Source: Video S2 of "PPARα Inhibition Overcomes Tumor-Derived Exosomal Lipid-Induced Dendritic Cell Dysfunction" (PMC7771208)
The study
The authors grow dendritic cells from mouse bone marrow, expose them to exosomes (small membrane vesicles) collected from mouse tumour cell cultures, and test how the exosomes affect the cells' lipid content and immune function.

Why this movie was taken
It follows cultured dendritic cells in the presence of tumour exosomes over time. If this is Video S2, green is PKH67, a membrane dye used to label the exosomes; if it is Video S1, green would instead be Bodipy. The paper does not say what the red channel reports, nor why some spots appear white. Single panel, recorded on an Opera Phenix high-content imaging system every 30 min. There is no printed clock or scale bar, and the total duration and exosome dose for the movie are not stated.

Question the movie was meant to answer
Do the labelled exosomes become associated with or enter the dendritic cells, and if so, when and where?

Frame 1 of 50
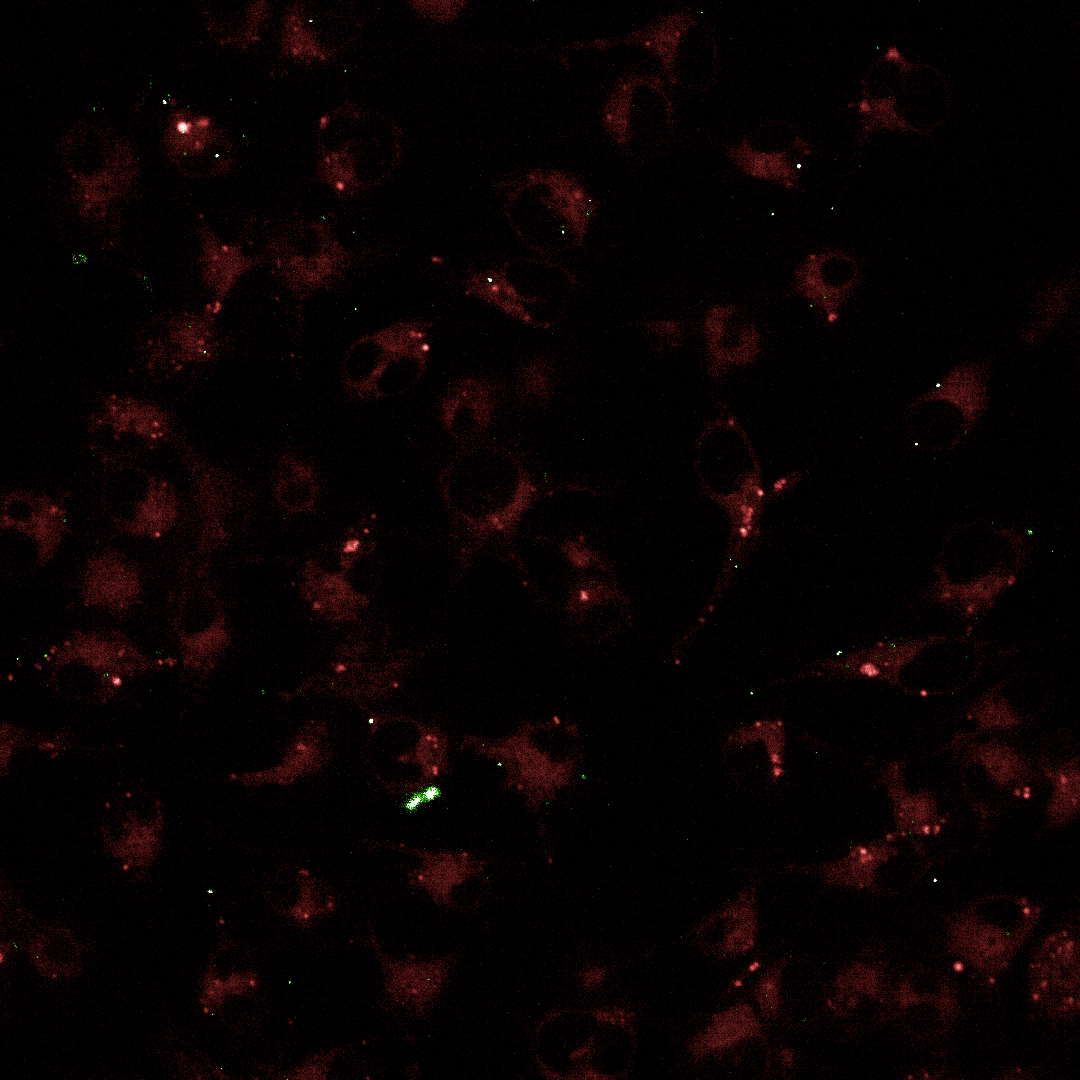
These are dendritic cells grown from mouse bone marrow, sentinels that constantly sample their surroundings by macropinocytosis, phagocytosis and receptor-mediated endocytosis. What they take in normally passes through endosomes to lysosomes, where proteins become peptides for presentation to T cells and lipids are released for storage or oxidation. Tumour exosomes can probably use the same routes, delivering membrane lipid, and the study asks whether that load impairs the cells' immune function. The movie tests the first step: whether vesicles, presumably labelled with PKH67, bind and enter the cells.

At the start, the cells carry little exosome label. Sparse PKH67 specks lie between cells, at their margins or over a few cell bodies; without depth information, overlap cannot separate binding from entry. The brightest deposit, beside one cell, is far too large for a single exosome and is probably a vesicle or dye aggregate. The cells look intact and spread, some with long, tapering processes. The unidentified second marker fills the cytoplasm and concentrates in puncta, often clustered beside the nucleus or along processes, which could be endolysosomes or lipid-rich bodies. It spares large round areas, probably nuclei, though cells with two may also hold a large vacuole.

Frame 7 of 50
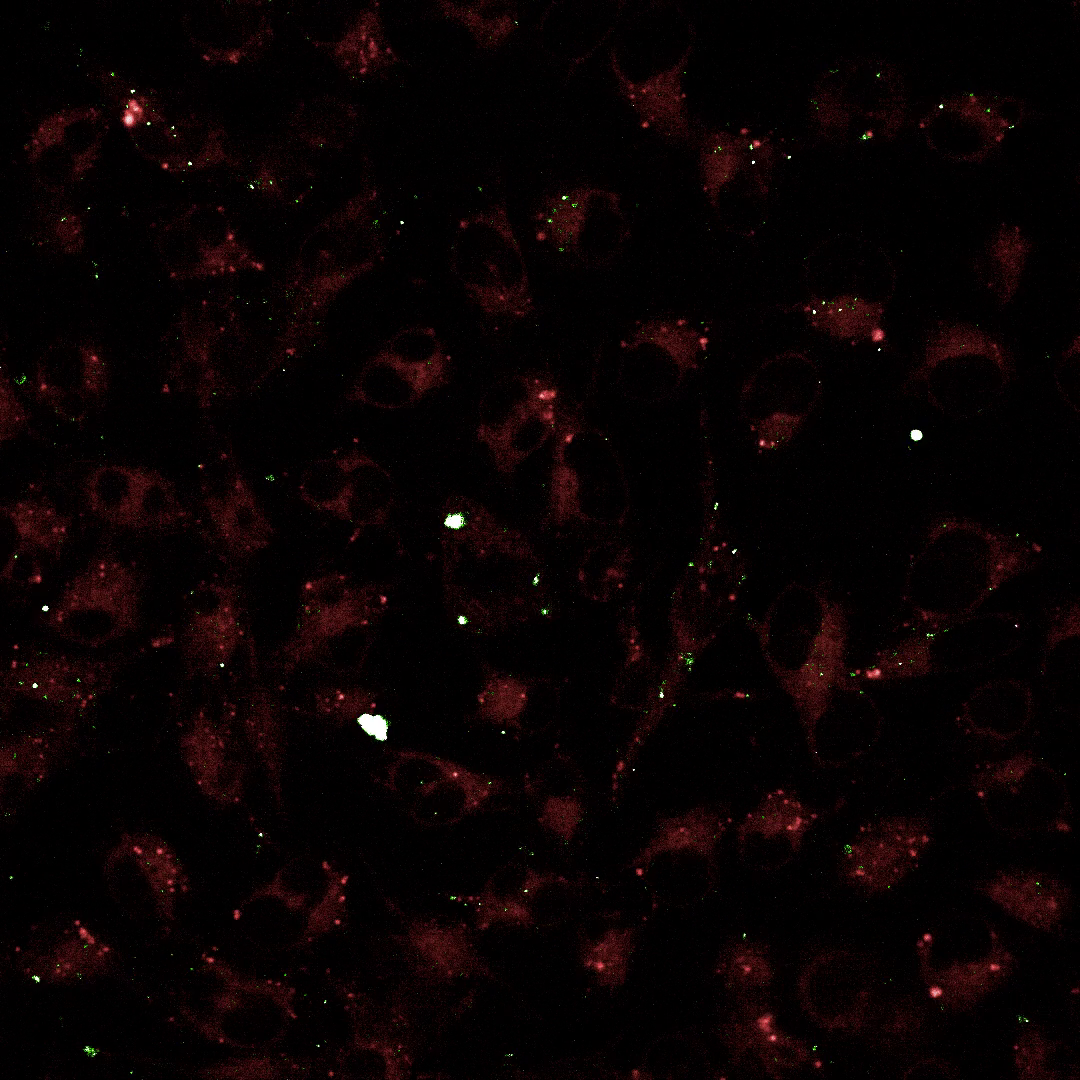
Over about three hours, the dendritic cells have begun to accumulate exosome label. PKH67 specks have become more numerous and sit more on cells: about 43% now lie over second-marker cytoplasm, which covers only 18% of the field, against 22% over 15% at the start. The build-up is gradual and uneven: some cells carry several specks while neighbours have almost none, perhaps because their endocytic activity or local exposure differs. One elongated cell gathers specks along its trailing process from about two hours, including a cluster at the tip that is gone by three hours.

Vesicles are probably being captured at the membrane and partly endocytosed, since specks sit within the cytoplasmic outline beside the nucleus-like areas, but surface binding would look similar. Most remain distinct from the second marker's puncta, so delivery to that compartment is not evident. One large aggregate seen at one hour is gone an hour later and back at almost the same spot at three hours, so it was probably out of focus rather than drifting, and its reappearance is not uptake. The cells keep moving and reshaping, with no obvious sign of widespread toxicity.

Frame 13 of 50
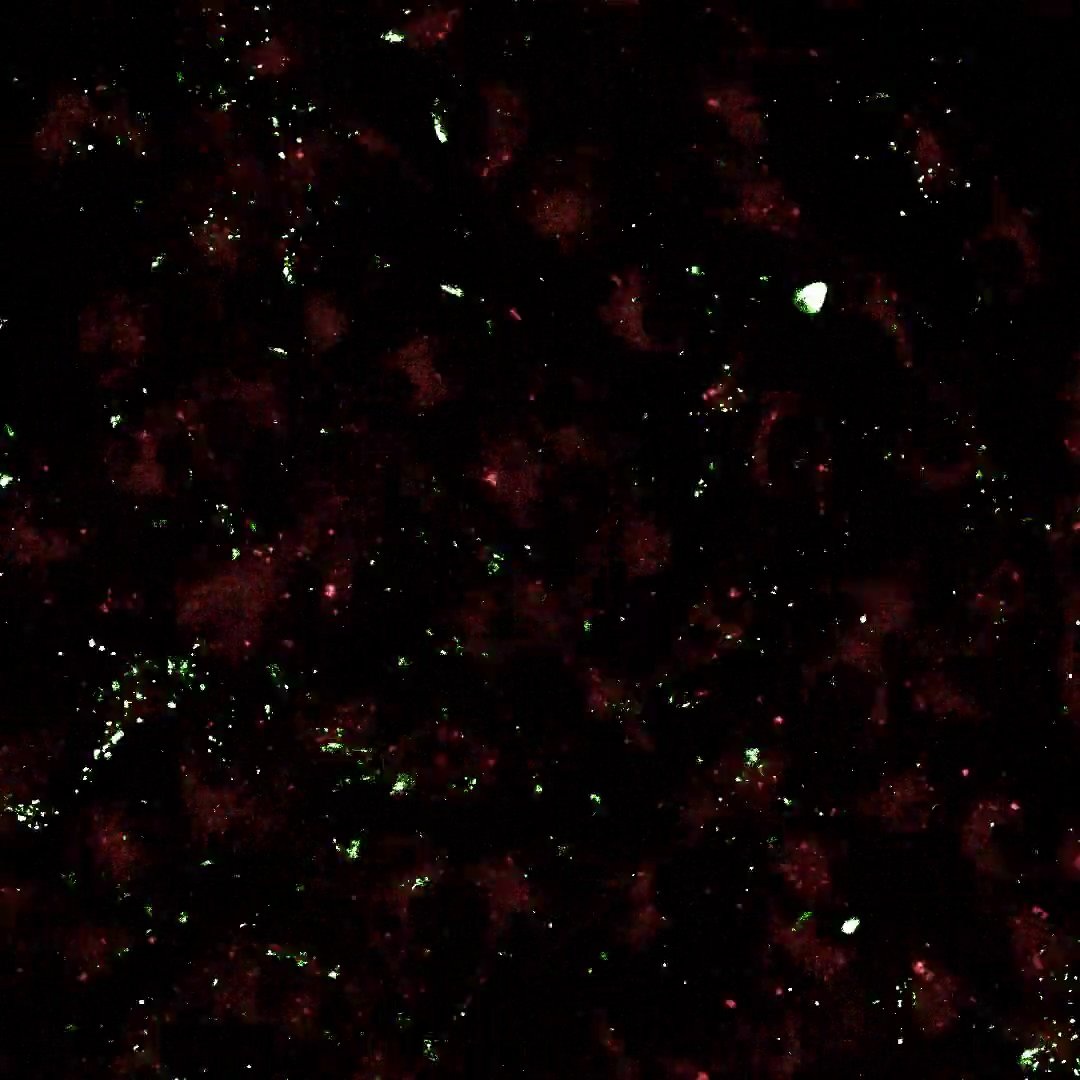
Exosome label keeps building on the dendritic cells from three to six hours, and a minority now carry much more than the rest. The area of bright PKH67 roughly triples, but about half of that gain comes in the last half hour, when the second marker dims, so a focal shift probably exaggerates it; before then the rise is gradual. One group of bright puncta has stayed at a field corner for about an hour, scattered around and over a patch of second-marker cytoplasm, as expected of one loaded cell. Another, beside the left edge, appears within one interval and then spreads; a cell that loaded elsewhere may have crawled in or come into focus, since uptake in place would probably be more gradual. Clustering of puncta in cell-sized patches fits vesicles gathering in endosomes, but surface clumps remain possible.

Most neighbours carry only scattered specks, so capture still looks uneven. The nucleus-like voids are harder to see, and a changed focal plane could also expose vesicles settled on the substrate. The many specks outside visible cytoplasm therefore cannot be counted as internalised.

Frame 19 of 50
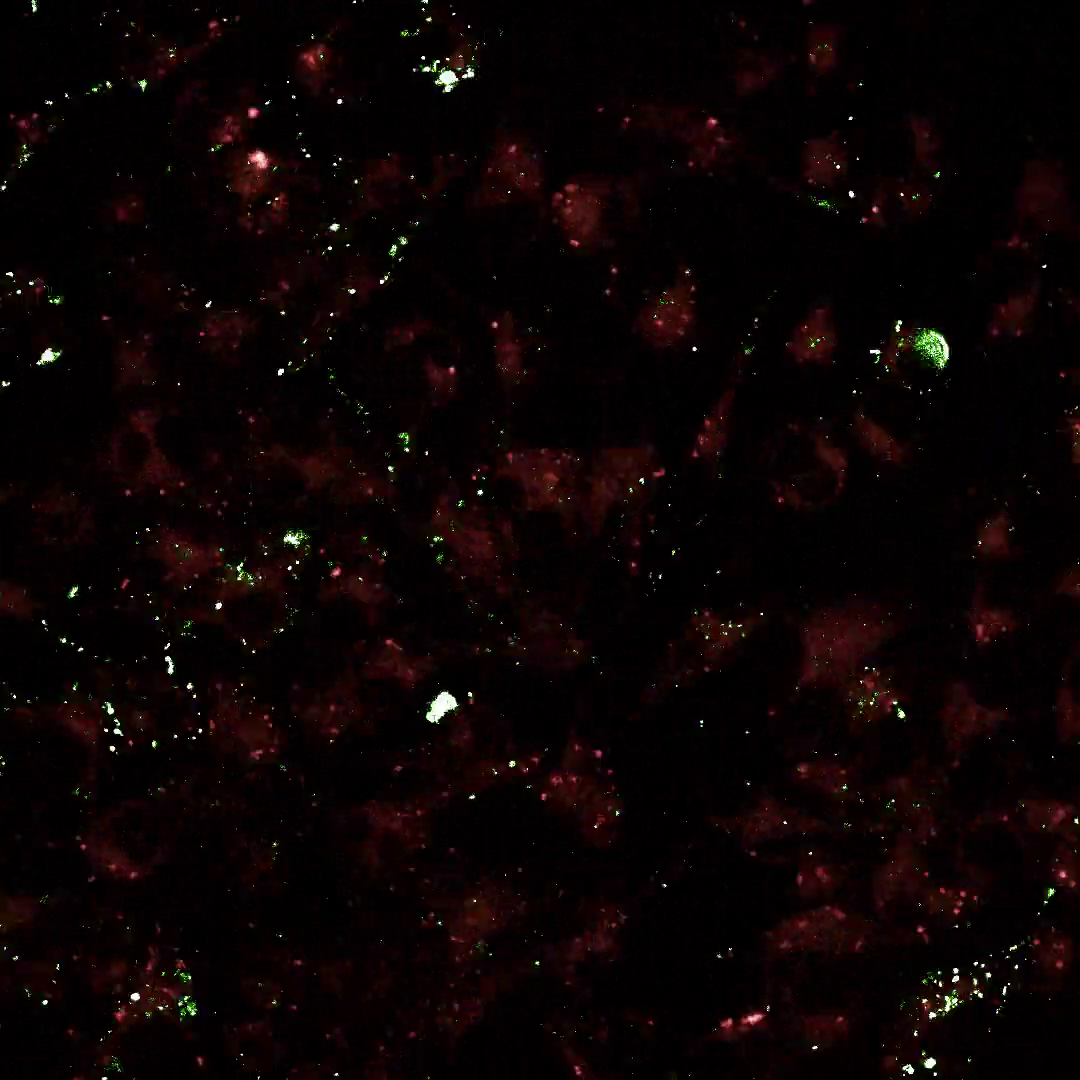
Individual dendritic cells hold on to exosome label from six to nine hours, while the field as a whole gains slowly beneath large fluctuations. The heavily loaded patch at the field corner persists, its puncta grouped around second-marker cytoplasm, and ends as an elongated cluster with a trailing string of PKH67 puncta, as expected if a motile cell carries its cargo in the body and along a process. The loaded group near the left edge also persists, its puncta rearranging into chains. Such retention fits endosomal storage, though firmly bound surface clumps could travel the same way. Several other cells now show fine specks over their cytoplasm, mostly separate from the second marker's puncta.

Label jumps across the field at eight hours, then falls within the hour, too fast for field-wide uptake and degradation; focus is the likelier cause. Between 6.5 and 9 hours, two time points at which the second marker is about equally bright, the label-bearing area grows by about half, which is a better guide to the real gain, although settling vesicles would add to it too.

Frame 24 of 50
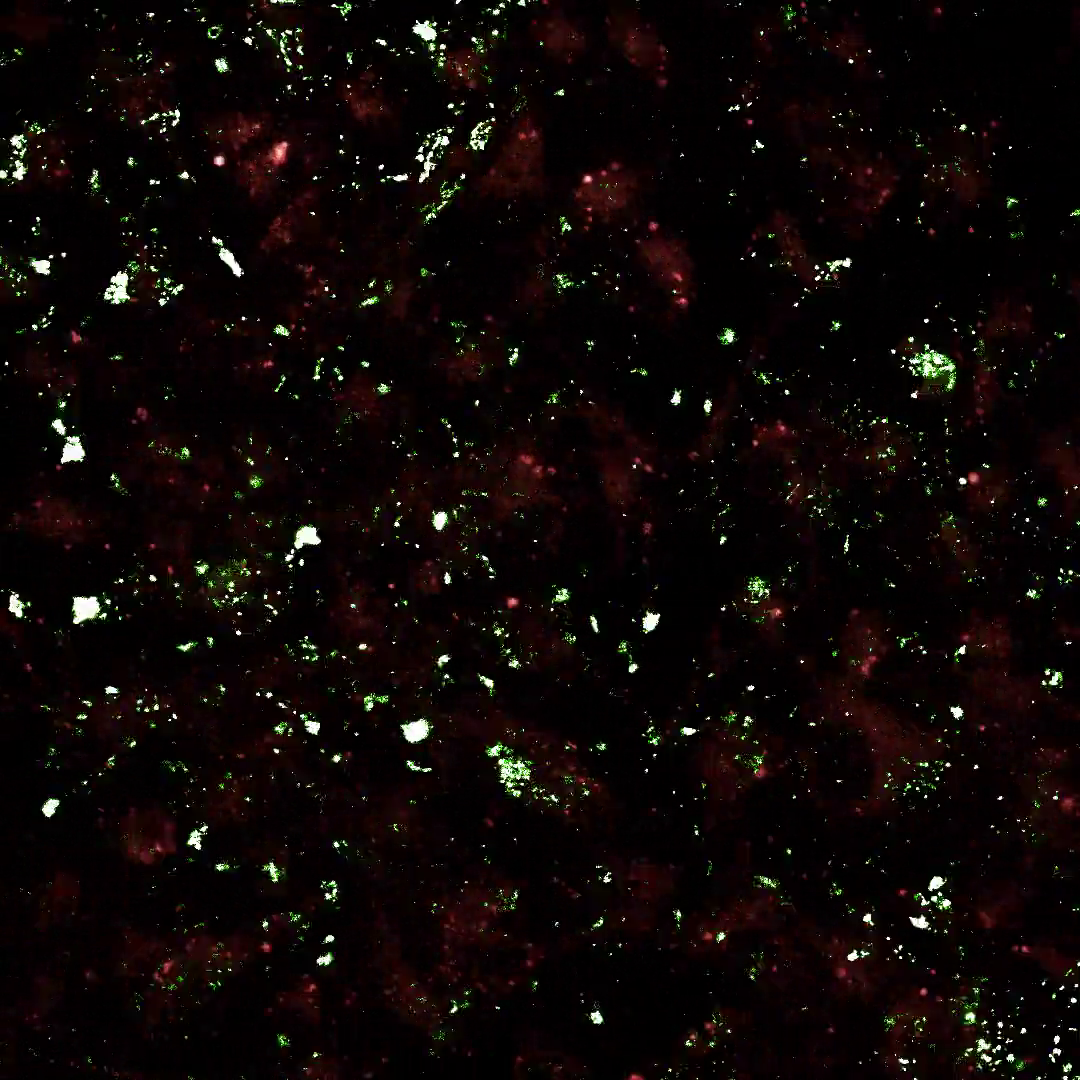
Dendritic cells and the spaces around them gain exosome label from 9 to 11.5 hours, although the abrupt surges exaggerate it. PKH67 signal jumps within half an hour, drops by 10.5 hours and returns by 11.5 hours. The second marker's cytoplasm dims when PKH67 is most abundant, so focal shifts probably expose different layers of cells and settled vesicles. Between 9 and 11 hours, however, the second marker is equally bright and the label-bearing area still doubles, more on the left side of the field, so a real gain probably underlies the swings.

Persistent patches say more about the cells. One cell toward the left edge keeps fine puncta over or beside its cytoplasm, and the corner patch also remains loaded. Near the upper margin, a compact cluster opens into strings, is compact again at 10.5 hours, and is strung out once more half an hour later, as endosomes or surface-bound vesicles would be if their carrier cell extended and retracted; focus could contribute to this alternation. The puncta stay largely distinct from the second marker's. Large, solid deposits are probably aggregates, and one lasts throughout, so not all of them simply drift away.

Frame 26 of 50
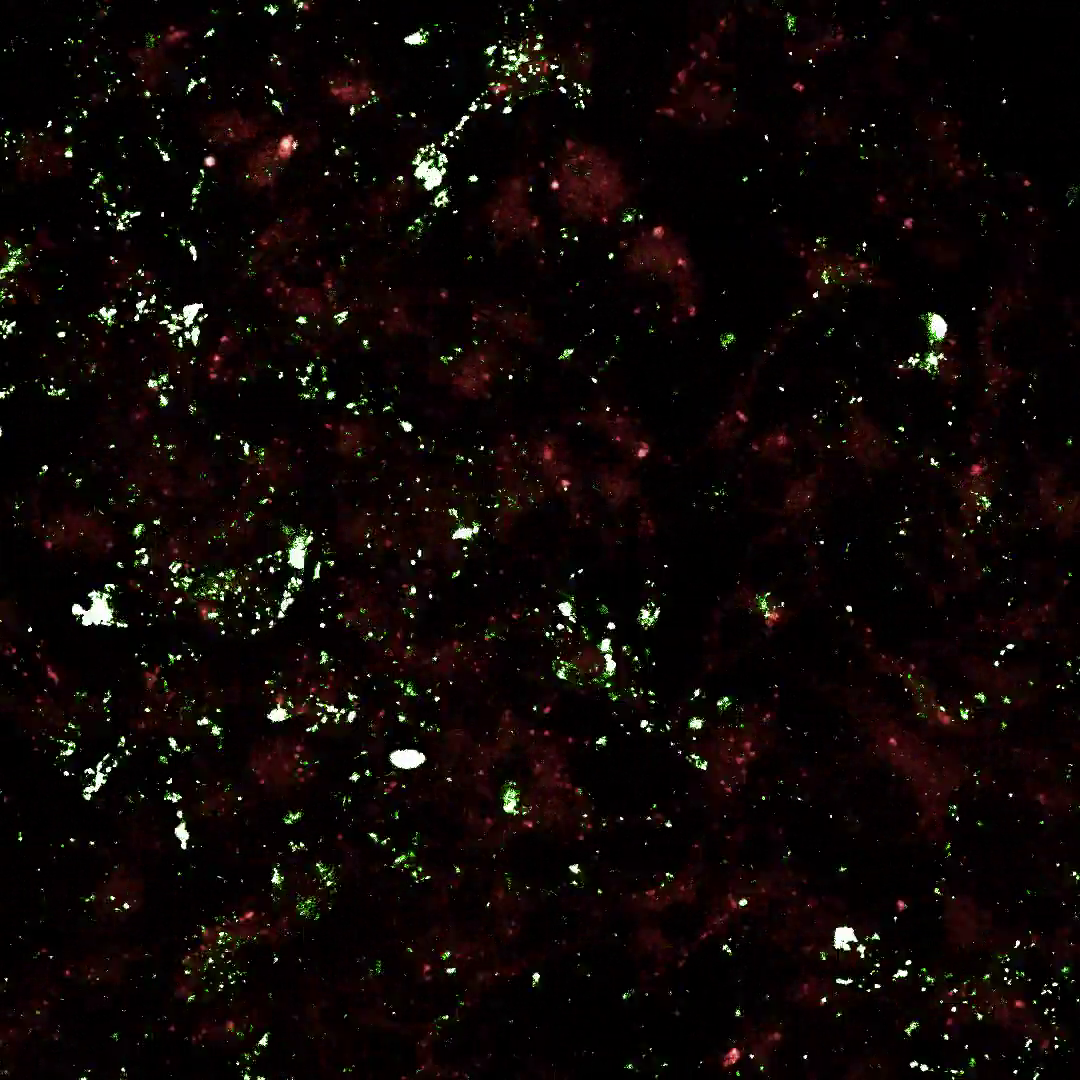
Between 11.5 and 12.5 hours, the dendritic cells mostly redistribute the label they have. The persistent cell toward the left edge gives the clearest sequence: PKH67 puncta form a curved string along its margin, reaching a bright deposit, then the string thickens while the deposit becomes less compact. The cell may be gripping an aggregate and drawing material along its membrane or into peripheral endosomes, but a neighbour's process lying against it would look similar.

Near the upper margin, two clusters become joined by a line of puncta, consistent with vesicles carried along a stretched process, or a bridge between two cells. In mid-field, puncta now partly ring a patch of second-marker cytoplasm, an arrangement that suits surface-bound vesicles as well as peripheral endosomes. The lasting large deposit changes orientation, so it is probably loosely held or being moved by a cell. The corner patch thins and spreads, perhaps through cell movement or focus, so its retention is less secure.

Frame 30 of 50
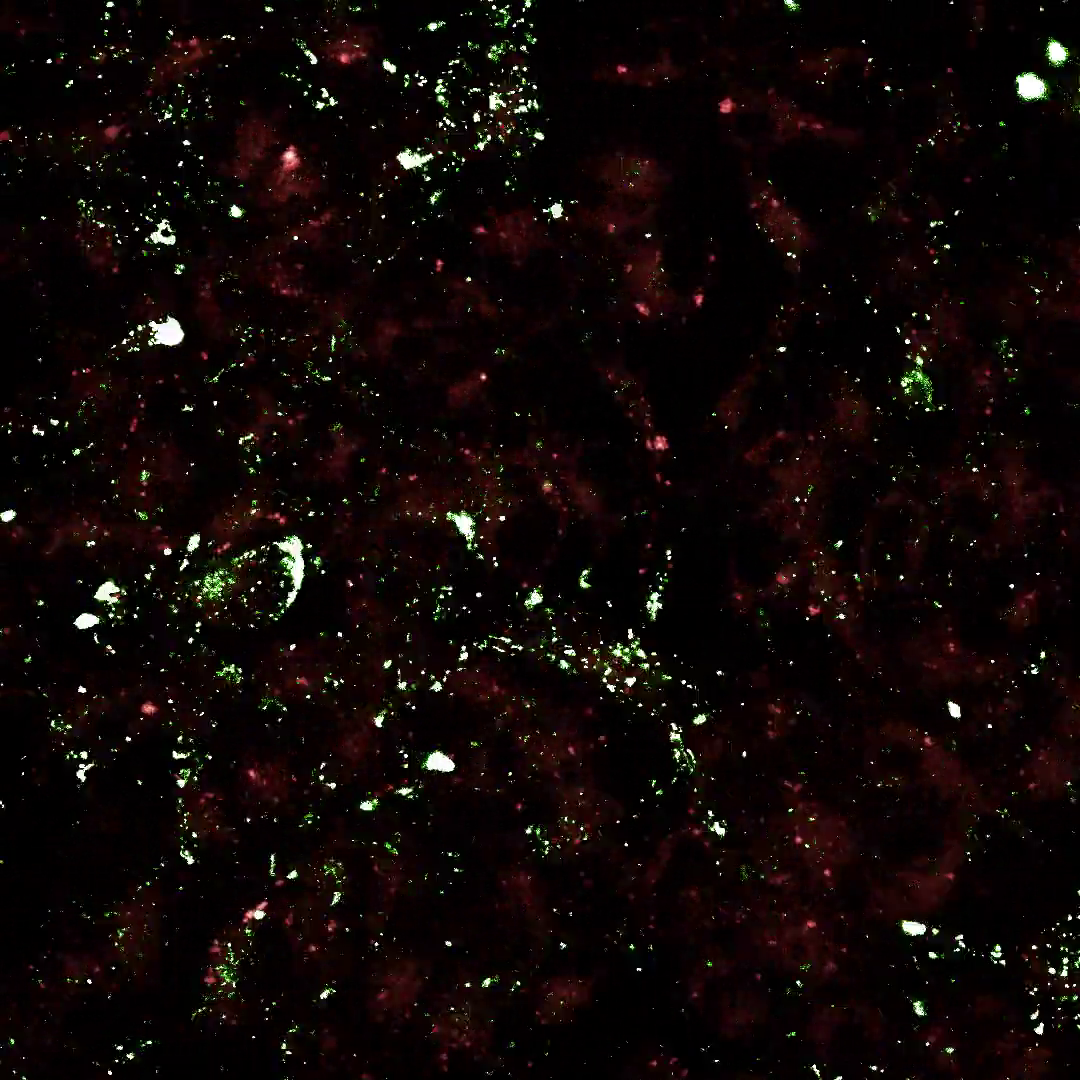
Label-bearing dendritic cells keep reshaping between 12.5 and 14.5 hours, carrying their PKH67 puncta with them, while the field as a whole shows no clear gain. In mid-field, the partial ring opens within an hour and puncta later extend along several arms from a common centre, as expected if one cell spreads its processes, though neighbouring cells could contribute. Toward the upper left, scattered puncta gather into a wedge and then a compact mass with a short tail, probably through cell contraction or converging endosomes; an aggregate gripped by a cell is also possible.

The persistent left-side cell keeps a marginal crescent and a separate granular patch on either side of a darker, nucleus-like area. This strengthens the case for stable association, without proving entry. The upper-margin string widens into a dispersed field of separate puncta over and around second-marker cytoplasm; its sharp edge toward the middle of the field was not there half an hour earlier, so it more likely marks the edge of the carrier cell. The lower corner patch also remains loaded, so its retention looks firmer than I suggested.

